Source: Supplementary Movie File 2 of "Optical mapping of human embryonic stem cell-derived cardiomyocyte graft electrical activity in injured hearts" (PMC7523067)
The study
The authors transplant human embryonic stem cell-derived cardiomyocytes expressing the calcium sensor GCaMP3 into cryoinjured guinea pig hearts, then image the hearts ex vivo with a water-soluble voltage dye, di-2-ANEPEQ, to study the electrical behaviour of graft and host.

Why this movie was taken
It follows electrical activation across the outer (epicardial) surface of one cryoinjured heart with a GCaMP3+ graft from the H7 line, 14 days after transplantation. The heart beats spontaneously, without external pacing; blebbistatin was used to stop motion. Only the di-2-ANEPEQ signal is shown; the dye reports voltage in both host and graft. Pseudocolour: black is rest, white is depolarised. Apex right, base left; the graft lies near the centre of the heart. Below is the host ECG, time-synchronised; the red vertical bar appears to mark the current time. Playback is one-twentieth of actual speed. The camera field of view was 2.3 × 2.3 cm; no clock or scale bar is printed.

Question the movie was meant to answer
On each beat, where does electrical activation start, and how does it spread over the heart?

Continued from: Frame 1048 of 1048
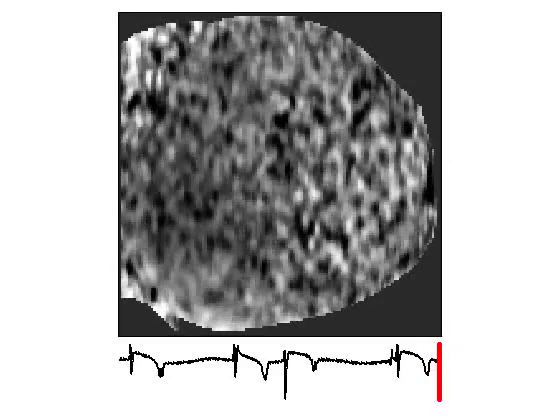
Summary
Host cardiomyocytes depolarise through sodium channels, pass current through gap junctions, hold a calcium-supported plateau and repolarise through potassium currents; blebbistatin suppresses contraction, so di-2-ANEPEQ can follow this cycle. The ventricle fired four times, with activation seen by about frames 46–52, 385–391, 556–562 and 919–925. Before beats one and two, a patch between centre and apex, probably including the graft, depolarised slowly for about 20 to 30 frames before the QRS, and the fast host front then left from it. Beat three came early, had a changed QRS, started nearer the apical rim and reached the patch late. Beat four started in or beside the patch with little lead. The base followed each time, with one lateral margin last. Plateaus and T-wave repolarisation followed (about 52–166, 391–508, 562–670 and 925–1048), and central-apical muscle was often slow to reach full rest.

A basal corner, probably atrium, fired near frames 149, 401, 655 and 907, evenly spaced and unrelated to the ventricular intervals.

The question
Largely answered for the surface. Beats one and two start in the patch between centre and apex, beat three near the apical rim and the muscle beside the patch, and beat four in or beside the patch. All spread to the base within about ten frames, lateral margin last. Spread toward the apex is less certain because the signal there is noisy. The slow lead before beats one and two favours a graft trigger over Purkinje-fed breakthrough, which would not normally show before the QRS. In another recording of this study, GCaMP3-marked graft gives a similar local, sustained di-2-ANEPEQ signal. Here no GCaMP3 is shown, so the patch could include slowly depolarising injured host muscle.

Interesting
First, a slow local depolarisation precedes two of the four beats over nearly the same area, is absent before beat three and at most weak before beat four. Intermittent graft pacing of the host would explain it; graft tissue lay at the earliest site of tachycardias in pigs (PMC6524945). Confidence is high for the signal, moderate for the cause. Simultaneous GCaMP3 imaging, intramural electrodes and graft ablation would test it.

Second, sharp ECG deflections near frames 137, 387, 638 and 890 each precede a firing of the basal corner by about 10 to 17 frames, giving one atrial cycle of about 252 frames. The one near 387 appears as an extra spike on the second QRS. Atria therefore probably beat independently of the ventricles, and the P wave before beat four may be coincidence. Confidence is fairly high, with four cycles. Atrial electrograms and pacing would test it.

Third, beat three follows after roughly half the other intervals. Its different start and QRS fit an early Purkinje or ventricular focus, or a very late conducted atrial impulse; the cause stays open. The lateral margin's late firing in all four beats suggests distance or slow coupling. Pacing from several sites and connexin-43 and scar staining would help.

